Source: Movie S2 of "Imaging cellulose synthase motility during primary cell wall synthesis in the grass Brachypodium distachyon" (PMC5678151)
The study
The authors made B. distachyon lines expressing a cellulose synthase catalytic subunit (CESA3 or CESA6) fused to mEGFP in a wild-type background. They image the tagged protein in living seedlings, in mesocotyl and root, with and without inhibitors, and compare it with Arabidopsis hypocotyl.

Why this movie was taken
It extends the mesocotyl imaging to a second organ, the root, with no inhibitor of cellulose synthesis or the cytoskeleton. The seedling, 3 to 4 days old and dark-grown, expresses GFP-BdCESA3; the grey-scale signal is GFP fluorescence. Roots were grown for several days on silver nitrate to suppress root hairs so that they could lie close to the coverslip. Single panel, TIRF microscope with a sub-critical illumination angle, so excitation reaches somewhat deeper than true TIRF. Exposure 0.1 s; each of the 200 frames is an average of 5 raw frames, 0.65 s between frames, about 130 s in all. No clock or scale bar is printed.

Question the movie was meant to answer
How is GFP-CESA3 signal distributed in root cells, and how, if at all, does it change position over time?

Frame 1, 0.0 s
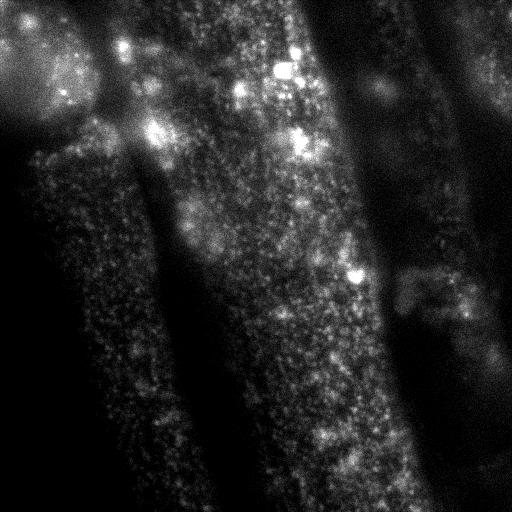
Elongated root cells, probably epidermal, lie side by side and carry GFP-CESA3 in what look like two pools. Fine, dim puncta densely cover the cell faces nearest the coverslip, as expected for cellulose synthase complexes in the plasma membrane. Larger, much brighter bodies, some sharp and some hazy, cluster mainly in the upper part of the central cell and are probably Golgi and other secretory or endocytic compartments in the cortical cytoplasm, which the sub-critical illumination can reach. The dark gaps between cells probably mark where their surfaces curve away from the excited layer, so they need not lack CESA3.

In other plants, complexes assemble in the Golgi, reach the membrane by vesicle and spin glucan chains into the wall. Polymerisation pushes each complex along, often guided by cortical microtubules, at a few hundred nanometres per minute. Golgi bodies, carried by actin and myosin, can travel micrometres per second. Two minutes without inhibitor should therefore separate slow membrane gliding from fast organelle traffic.

At this instant the membrane is already well populated, with no obvious long, ordered rows of puncta. Signal differs between cells, perhaps through expression or distance from the coverslip. One frame cannot show whether any complex is moving or synthesising.

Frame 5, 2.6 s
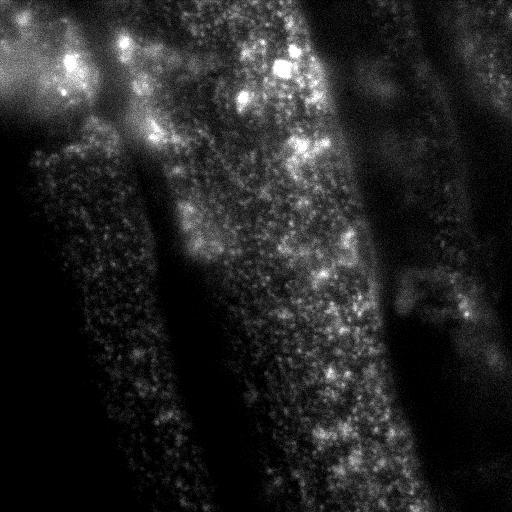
The GFP-CESA3 pools are already separating by speed, with the large compartments being carried about while the membrane population holds still. In the central cell, a very bright body near the flank is there for the first two-thirds of a second and gone by 1.3 s. In the neighbouring cell at upper left, a bright body appears by 1.3 s and stays. Bleaching would not remove one body so abruptly while its neighbours persist, so these organelles probably moved into or out of the illuminated cortex, as actin-myosin transport of Golgi does in other plant cells. The loss need not mean fusion with the membrane.

Traffic is uneven: the brightest body in the central cell barely moves, perhaps tethered or paused, while the cluster below it changes shape.

The fine puncta of the left cell keep nearly the same pattern. At typical synthase speeds, a complex would advance only about 10-20 nm in this time, below resolution, so this stillness does not mean synthesis is idle.

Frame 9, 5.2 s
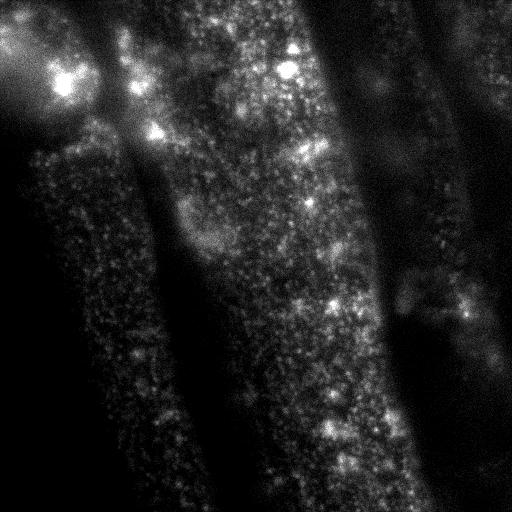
Compartments carrying GFP-CESA3 keep entering, leaving and regrouping in the cortex, and some of this traffic seems to run in depth as well as along the cell. One bright body in the upper central cell dims steadily over 2.6 s to a faint haze while barely shifting sideways. A Golgi body or other compartment sinking away from the illuminated layer would do this, although CESA3 leaving it by vesicle cannot be excluded. Lower in the same cell, a compact body is visible only at 5.2 s, probably a fresh arrival. In the upper-left cell, separate bright bodies converge into one larger mass, so they may be clustering rather than fusing.

The brightest central body stays put, and the left cell's fine puncta keep their pattern. A faint oblique file of puncta persists through most of this interval in the central cell, so the first note's lack of ordered rows may be too strong. It could be complexes along a microtubule, but no gliding is resolved yet.

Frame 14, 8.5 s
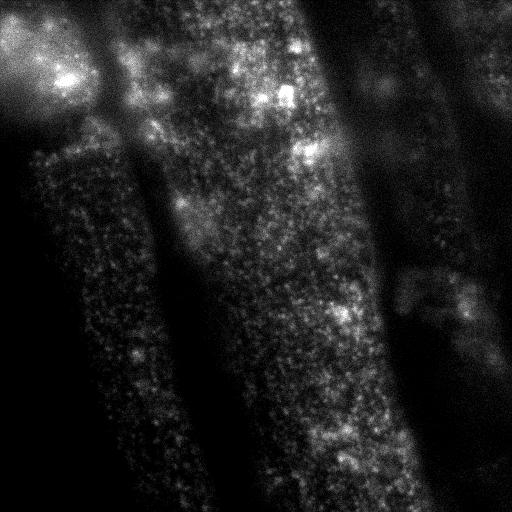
Organelle traffic in the central cell shows a stop-and-go character, as expected if actin-myosin transport carries Golgi or other CESA3 compartments in runs between pauses. The brightest central body holds its place until 6.5 s, appears dimmer and smeared at 7.2 s, and a similar body sits farther down the cell at 7.8 s, hardly advancing by 8.5 s. This is probably one organelle making a short run, so its earlier stillness was a pause rather than lasting tethering, although one body leaving as another arrives cannot be ruled out.

In the upper-left cell the large mass disperses by 7.2 s and a compact bright body reappears at 7.8 s, which favours transient clustering over fusion. A small body midway along the central cell persists to 7.2 s, then fades almost completely, and several bodies lower down also dim, probably as they leave the illuminated cortex.

The left cell's fine puncta keep their pattern, so this traffic is not whole-root drift; membrane gliding remains unresolved.

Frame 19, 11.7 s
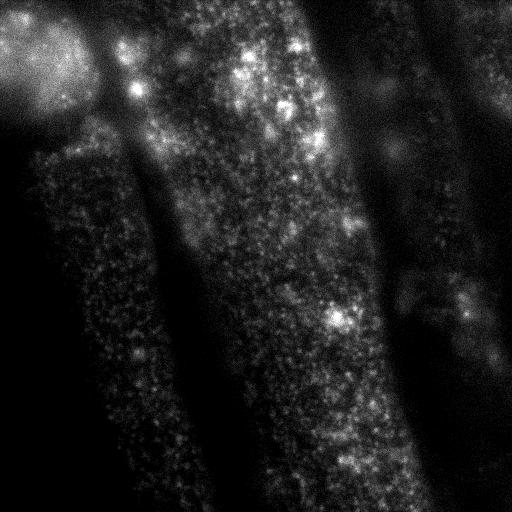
Individual CESA3 compartments are now showing structure as well as movement, which strengthens the Golgi reading. In the upper central cell, one bright body dims, shifts slightly down the cell and by 10.4-11.7 s resembles a small horseshoe or ring with a darker centre. In Arabidopsis, CESA-bearing Golgi often look like rings because the label sits toward the cisternal rims, so this is probably a Golgi body tilting or refocusing.

Exchange with deeper cytoplasm continues in both directions. The upper-left cell's compact body is lost by 9.1 s, while a body at the central cell's left flank brightens and sharpens in place from 9.7 to 11.7 s, as if rising toward the membrane. Another appears at the opposite flank by 11.0 s and stays. Farther down, a cluster opens into two parts by 9.7 s and is compact again by 11.7 s.

A small, sharp punctum appears only at 11.7 s; it could be a vesicle or small CESA compartment, but delivery to the membrane cannot be claimed. The left cell's fine puncta still show no resolvable gliding.

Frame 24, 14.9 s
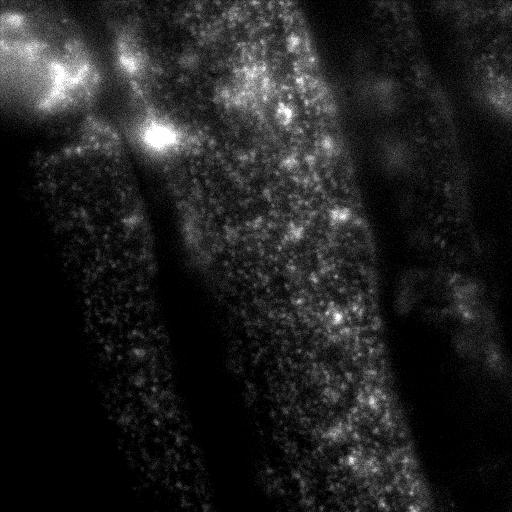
The upper cells are receiving their largest deliveries of CESA3 compartments so far, at transport speed. At the central cell's left flank, a dim haze flares between 13.6 and 14.9 s into the brightest mass in view. New synthesis could not add so much GFP-CESA3 in about 1 s, so a large compartment or a knot of Golgi has probably streamed in or risen into the cortex. The body just above it faded by 13.0 s, but nothing visible links the two. In the upper-left cell, bright bodies gather from 12.3 s and form a branched array by 14.9 s, perhaps along a cytoplasmic strand.

Other bodies behave differently. The ring-like one keeps its shape and place throughout, which supports a real, paused Golgi. A body at the right flank appears at 13.0 s and is gone by 14.9 s, while one farther down sharpens at 13.0 s and stays. The small sharp punctum lasts only to 12.3 s, so it gives no evidence of stable insertion into the membrane. The left cell's fine puncta still show no resolvable gliding.

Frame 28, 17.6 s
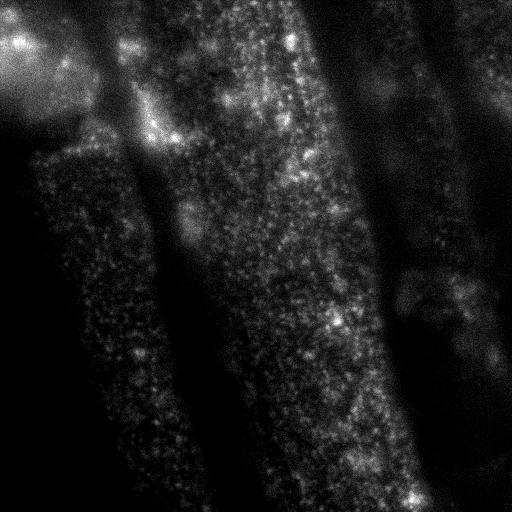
The big delivery at the central cell's left flank proves brief, and its break-up suggests that several CESA3 compartments were travelling together. The mass peaks at 15.6 s, extends a tail into the cell by 16.2 s, then shrinks to a hazy wedge containing a few small bright bodies by 17.6 s. A knot of Golgi or vesicles dispersing or sinking fits this better than one large organelle, and nothing shows that its cargo joined the membrane. The upper-left cell's branched array narrows to an oblique band, splits into separate bodies by 16.2 s and largely disappears, so that gathering was transient too.

Meanwhile a haze farther down the left flank grows more compact, and a body brightens low on the right flank. The ring-like body holds its place but loses its clear ring, perhaps by tilting.

In the upper central cell, fine puncta now form short files roughly along the cell's length, possibly complexes on cortical microtubules. They and the left cell's puncta show no resolvable gliding.

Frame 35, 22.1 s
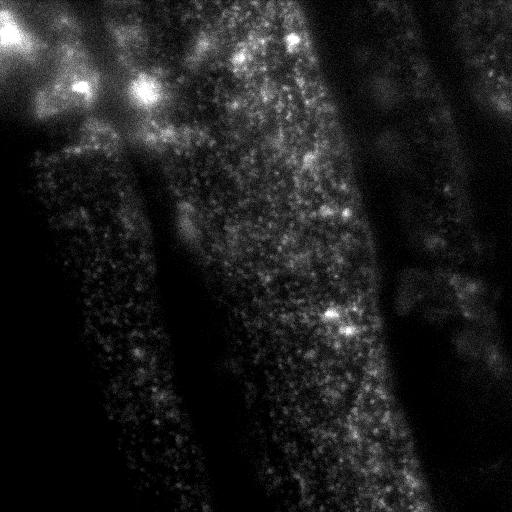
GFP-CESA3 compartments regroup again at the central cell's left flank, so the dispersal described at 17.6 s was not a lasting clearance. By 18.2 s a body appears at the upper end of the wedge, and it brightens within about 1 s. The bodies at the lower end flare until 19.5 s, then fade by 21.4 s, leaving fine puncta where they were. The upper body stays put as a round, hazy mass, probably a Golgi cluster or other large compartment slightly below the sharpest plane. Cargo could have shifted between the two ends, but no body is seen crossing, so separate movements in depth fit equally well.

The upper-left cell also gains a compact body between 19.5 and 21.4 s. Midway along the central cell, one cluster opens into two bodies by 19.5 s and they stay close together, so neighbouring compartments can separate yet pause side by side. The body low on the right flank has faded by 19.5 s.

The left cell's puncta, including a row along its upper end, show no resolvable gliding.

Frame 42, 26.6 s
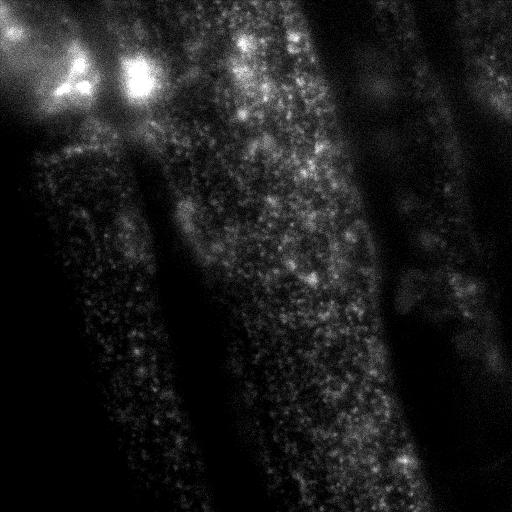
GFP-CESA3 compartments are accumulating again in the upper cells while leaving the middle of the central cell, so the cortical pool is being redistributed locally. The left-flank body brightens mostly after 24.7 s and lengthens along the cell by 26.6 s. Such rapid growth probably means more Golgi or other compartments are joining the group or rising with it. In the upper-left cell, three touching bodies reappear at 26.6 s, much like the earlier branched array, hinting at a recurrent gathering site or cytoplasmic strand.

Midway down the central cell, the paired bodies draw together by 23.4 s. Only the lower is distinct at 24.7 s, and it fades by 26.6 s, so their pause was temporary. Just above, a short streak brightens at 26.0 s, perhaps a compartment moving during the averaged exposure. Near the top, another pair appears at 24.7 s and one member is lost by 26.0 s.

A faint haze also strengthens at the left cell's flank, perhaps organelles there. Its fine puncta still show no resolvable gliding.

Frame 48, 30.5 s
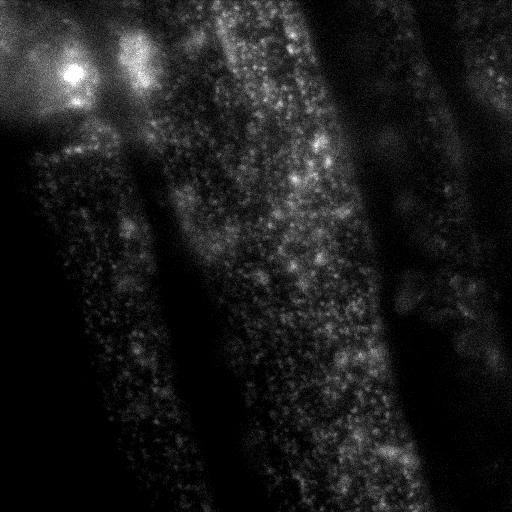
The central cell now shows what looks like a coordinated run of GFP-CESA3 compartments along the cortex. The upper bodies give way to a bright cluster slightly farther down at 27.3 s, which spreads into haze by 27.9 s. Signal then rises progressively down the cell and toward the right flank, where several bodies sharpen by 30.5 s. This sequence suggests Golgi or vesicles carried in one cytoplasmic stream, probably by actin-myosin, though separate bodies rising and sinking could mimic part of it.

The left-flank group moves the other way. It dims to granular haze by 28.6 s but keeps creeping up the cell, by nearly a tenth of the cell's width over the interval, so compartments on the two sides of this cell probably follow separate, oppositely directed tracks.

Once the cluster clears, a short row of evenly spaced puncta lies across the upper central cell and holds its place from 28.6 to 30.5 s. Such persistence fits membrane complexes, perhaps on a transverse cortical microtubule, so the membrane's order may not be only lengthwise as the earlier files suggested. The upper-left trio becomes a large round body with a smaller one below. The left cell's puncta show no resolvable gliding.

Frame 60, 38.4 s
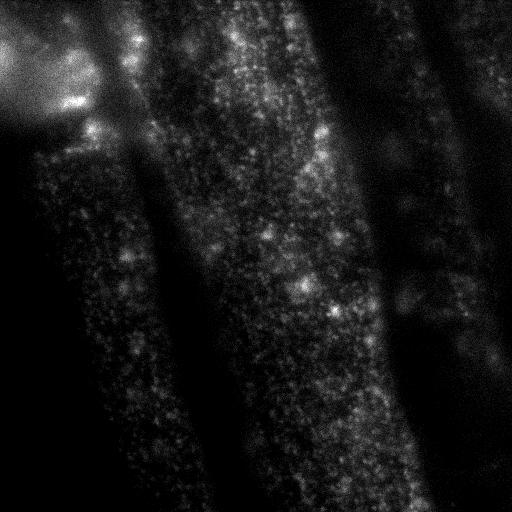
The central cell's run of CESA3 compartments breaks up into separate pauses and excursions. Beside the right flank, one body holds its place throughout, while those below it briefly form a crescent at 33.1 s, blur into haze, then regroup as a chain by 38.4 s. Farther down, a bright body seen at 33.1-34.4 s is gone by 35.7 s, and another appears a little higher by 37.1 s; no path links them. Golgi probably share a stream but stop independently.

The left-flank haze condenses into one bright mass by 35.7 s and separates into two bodies by 38.4 s, while the upper-left cell's large body fades, leaving a bar along the cell end. The left cell also gains compact bodies, so its cytoplasm is not static.

The transverse row of puncta outlasts this traffic, strengthening the case for membrane complexes. Even active complexes might advance only some 30-50 nm in these 8 s, so its stillness does not exclude synthesis.

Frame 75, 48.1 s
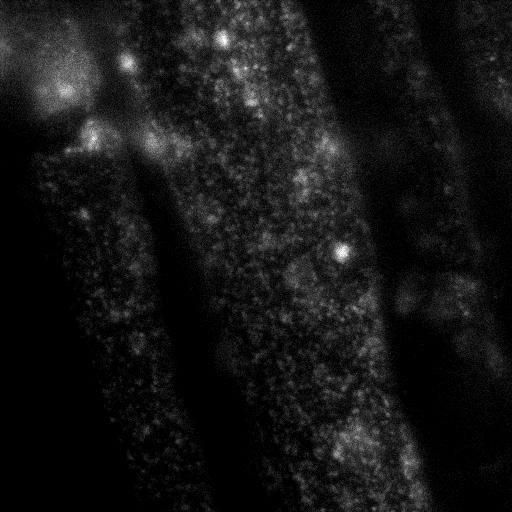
At least one GFP-CESA3 compartment can now be followed along a path, which is the clearest evidence so far for directed transport rather than bodies just rising and sinking. A very bright body enters the upper central cell at 44.9 s and is farther down in each frame to 48.1 s, covering about a fifth of the cell's width in 3 s. In an ordinary root epidermal cell, some 15 µm wide, that would be roughly 1 µm per second, as expected of a Golgi body or similar compartment on actin-myosin.

Other bodies behave differently. The right-flank chain reduces to one sharp body by 42.9 s, then to haze by 46.8 s. The mid-cell group leaves by 44.9 s. Near it, a dim, long-paused body gives way to a much brighter one slightly lower, which either rose toward the membrane or replaced it.

The membrane puncta give a first hint of gliding. Compared with their positions at the start, those of the left and central cells are now spread slightly along the cell's length but not across it, as if many had crept up or down by a distance near the optical limit. The transverse row has not shifted measurably for about 20 s, so its puncta may be paused complexes or docked vesicles rather than active synthases.

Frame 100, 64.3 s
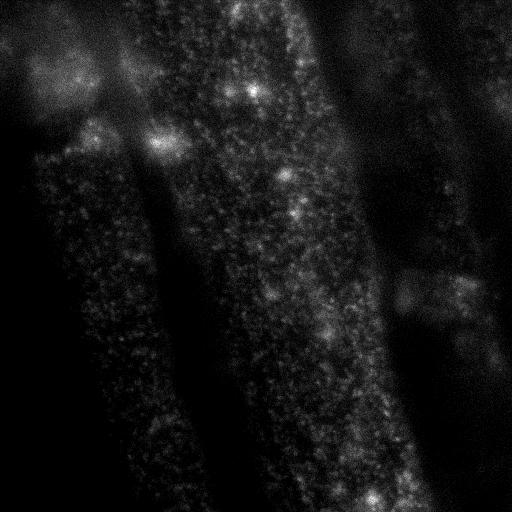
The membrane puncta have now visibly glided, which is the behaviour expected of working synthase complexes. By 64.3 s those of the left and central cells have separated into two populations, one displaced up and the other down the cell's long axis, each by roughly one-fiftieth of the central cell's width since the start. Opposite movement within the same cell rules out root drift. In a 15 µm-wide cell the speed is about 0.3 µm per minute, within the range measured for complexes in Arabidopsis and moss (PMC6161165, PMC5768717). The transverse row dims without moving, so its puncta were not gliding like their neighbours.

GFP-CESA3 compartments travel far faster, in runs and pauses. The body that ran earlier rests from 48.8 to 50.1 s, runs down the cell again at nearly its former speed until about 55 s, then is lost by 55.9 s, probably sinking or breaking up.

The left-flank site keeps refilling: haze condenses into an intense mass at 55.9 s, has collapsed by 59.1 s and builds again by 64.3 s. Thicker cytoplasm or converging actin strands could repeatedly gather Golgi there, though rising and sinking in depth would look similar. The right-flank body is gone by 50.7 s, and a bright pair stands in the upper region by 64.3 s.

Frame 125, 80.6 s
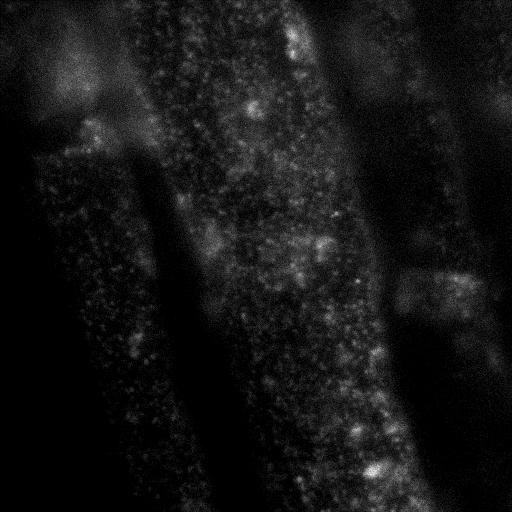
GFP-CESA3 compartments in the middle of the central cell line up along a shared track and then move along it in both directions. Two paused bodies keep their places while the line between and below them fills, so that from 69.5 to 72.8 s a straight string of small bodies runs along the cell's length, probably on a longitudinal actin bundle. From 76.0 to 80.0 s two bodies can be followed: the lower moves up by about a tenth of the cell's width while the upper comes down slightly, and they end side by side. Shared tracks here therefore need not mean one-way streaming.

The left-flank site empties by 69.5 s, flares at 72.8 s and fades to haze by 75.4 s, another refill of a recurrent gathering place. At the upper right flank, a group brightens by 75.4 s and stays, so some pauses last at least 5 s. Two bodies look ring-like or curved at 80.6 s, again suggesting Golgi. The left cell now holds a compact body midway down.

The membrane puncta keep gliding: the two populations have drawn farther apart along the cell axis at about the same speed. Haze veils the oblique file near the left flank, but puncta still lie along its line.

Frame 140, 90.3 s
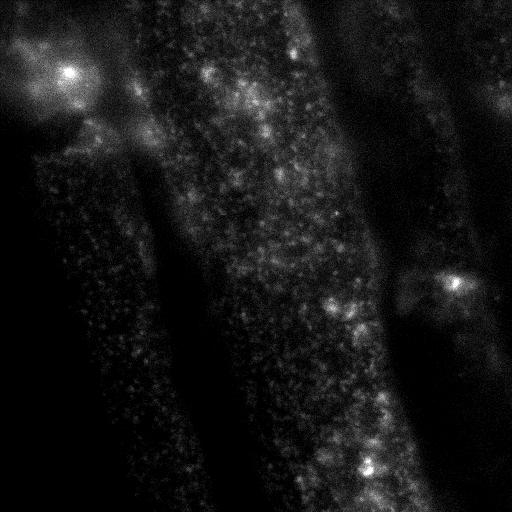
GFP-CESA3 compartments advance up the central cell's left flank, confirming that traffic here is not simply down the cell. Haze condenses by 81.9 s and lies farther up at 83.8 s; a compact bright mass follows higher still at 85.8-87.1 s, then an elongated streak beyond it by 88.4 s. The sequence spans about three-quarters of a cell width in some 7 s, plausible for actin-myosin transport, but the lower body is still visible when the upper one appears, so this is at least two bodies in succession, and rising in turn could mimic part of it. The flank may therefore be a transport lane as well as a gathering site. Meanwhile, the ring-like body near mid-width shifts down the cell until 83.8 s.

Other compartments pause: the brightest body low in the central cell stays nearly in place for all 10 s while changing shape, and one in the right-hand cell brightens steadily in place. The upper-left cell's bright body arrives only by 88.4 s.

The left cell's mid-length body fades by 83.8 s. Its membrane puncta, like those of the central and right-hand cells, continue to separate along the cell axis in two opposed directions, so gliding is common to the cells in view.

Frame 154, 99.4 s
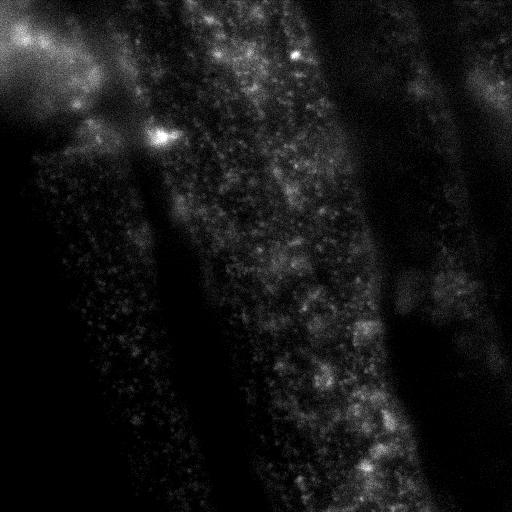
The upper-left cell now fills with bright GFP-CESA3 compartments. By 91.6 s it is about three-quarters brighter than a few seconds before, and several separate bodies remain there to 99.4 s. New synthesis could not supply so much label so fast, so Golgi and related compartments have probably streamed or risen toward this face. The right-hand cell's body fades by 94.9 s, so a general change of focus or illumination does not explain it.

The central cell's left-flank site refills more than once. It brightens at 91.6 s, condenses into an intense mass at 95.5 s, falls to faint haze by 97.5 s, and at 98.8-99.4 s again holds a compact, very bright mass with a tail pointing into the cell. This again marks a preferred gathering site.

Pause times differ widely. Two brilliant bodies appear in the upper central cell at 91.6 s; one is gone by 93.6 s, while the other dims and is lost by 98.1 s. Yet a small, sharp body at the upper right flank stays put for all 9 s, perhaps tethered. Several mid-cell bodies look ring-like, again favouring Golgi.

The oblique file near the left flank keeps its line while puncta shift slowly along it, as complexes following one microtubule would.

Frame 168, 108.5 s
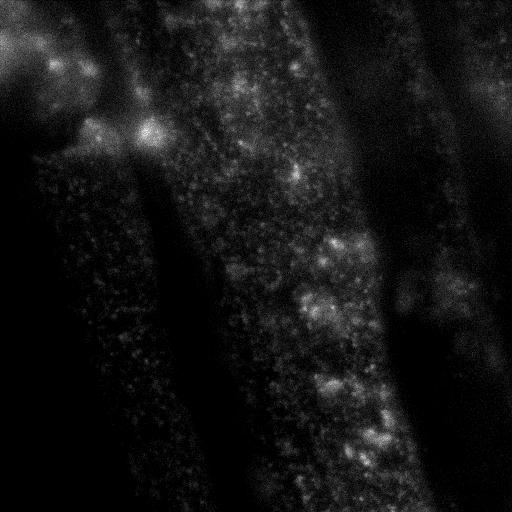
GFP-CESA3 compartments empty from the central cell's left-flank site and refill it within 8 s, probably by Golgi streaming through the cortex. The mass stretches along its tail at 100.8 s and is almost gone by 102.7 s, then haze builds from 104.0 s to a brilliant round mass at 107.2 s that is already dimming at 108.5 s. Its blurred outline suggests a Golgi group lying slightly deep rather than cargo in the membrane.

In the upper central cell, two brilliant bodies at 100.8 s give way to a streak farther down at 102.7 s and a looser trail by 104.0 s, suggesting a run down the cell. On the right side, by contrast, bodies brighten progressively farther up from 105.3 to 108.5 s, through upward transport or successive rising.

The small upper right-flank body dims and shifts down by 107.2 s, so any tether was temporary. The oblique puncta file stays near the left flank as the haze comes and goes, supporting masking and a membrane location. Around it, the two opposed populations of gliding puncta are now clearly separate; this slow, steady movement continues beneath compartments that come and go within seconds.

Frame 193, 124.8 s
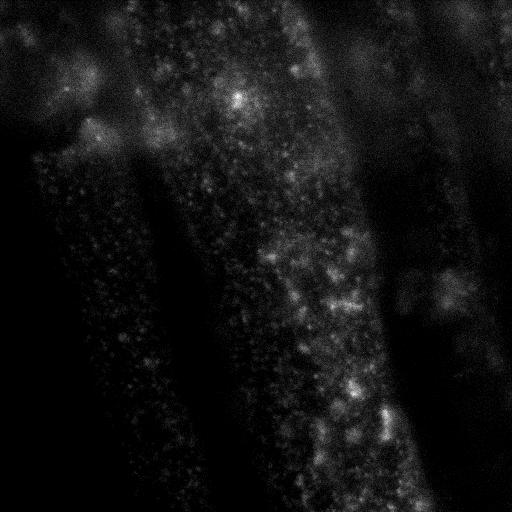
The central cell's left-flank site again holds a changing group of GFP-CESA3 compartments, now seen as separate bodies. The hazy mass gives way to a compact body slightly farther into the cell by 113.8 s. Two intense bodies sit side by side at 122.2 s, and only haze remains at 124.8 s. This supports a Golgi group moving through or sinking, not one organelle delivering its cargo to the membrane.

Pauses elsewhere vary: a mid-cell body holds its place to 117.0 s before fading, whereas a curved chain low on the right flank straightens into a rod that stays to the end, perhaps Golgi parked along one track or a cisterna seen edge-on. Higher up, haze condenses into a bright body by 124.8 s, probably rising.

One small punctum in the upper central cell keeps its position for all 16 s. Gliding over so short a time is below the optical limit, so it could be a complex or a tethered compartment. The oblique file near the left flank is clear again at 117.0-119.6 s. Over the movie so far, the surrounding puncta have moved far enough, in both directions along the cell, for active synthesis to be the likeliest cause.

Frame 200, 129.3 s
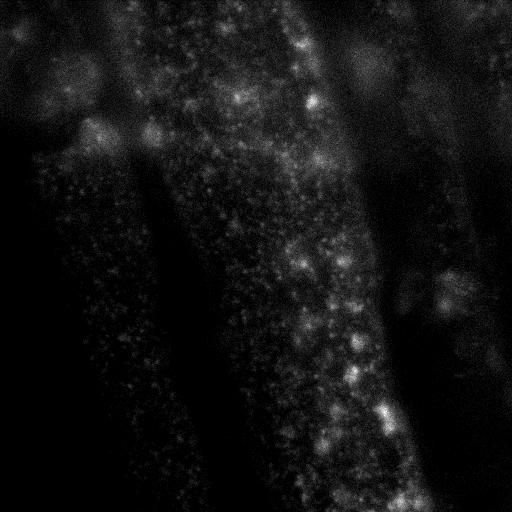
One GFP-CESA3 compartment low in the central cell creeps instead of running or stopping. It moves steadily up the cell by about an eighth of the cell's width in 4.5 s and looks ring-like at 127.4 s. This is probably a Golgi body on actin-myosin: a little under half as fast as the earlier run, yet some 75 times faster than the gliding puncta, so cellulose synthesis cannot be pushing it. Just above it, another body brightens almost in place from 128.0 s, probably rising into the cortex.

The left-flank haze condenses into a compact body by 127.4 s, which stays. The brilliant upper central body fades by then, and a sharp one appears at the right flank at 129.3 s. The parked rod becomes two-lobed, so it may be two adjacent Golgi.

The oblique file is visible at 126.1 s. Since the start, the puncta of both the left and central cells have separated into two populations displaced up and down the cell axis by about one-twentieth of the central cell's width each, some 0.7 µm if that cell is about 15 µm wide. This bidirectional gliding is what complexes extruding cellulose into the wall would do, although the movie does not image cellulose.

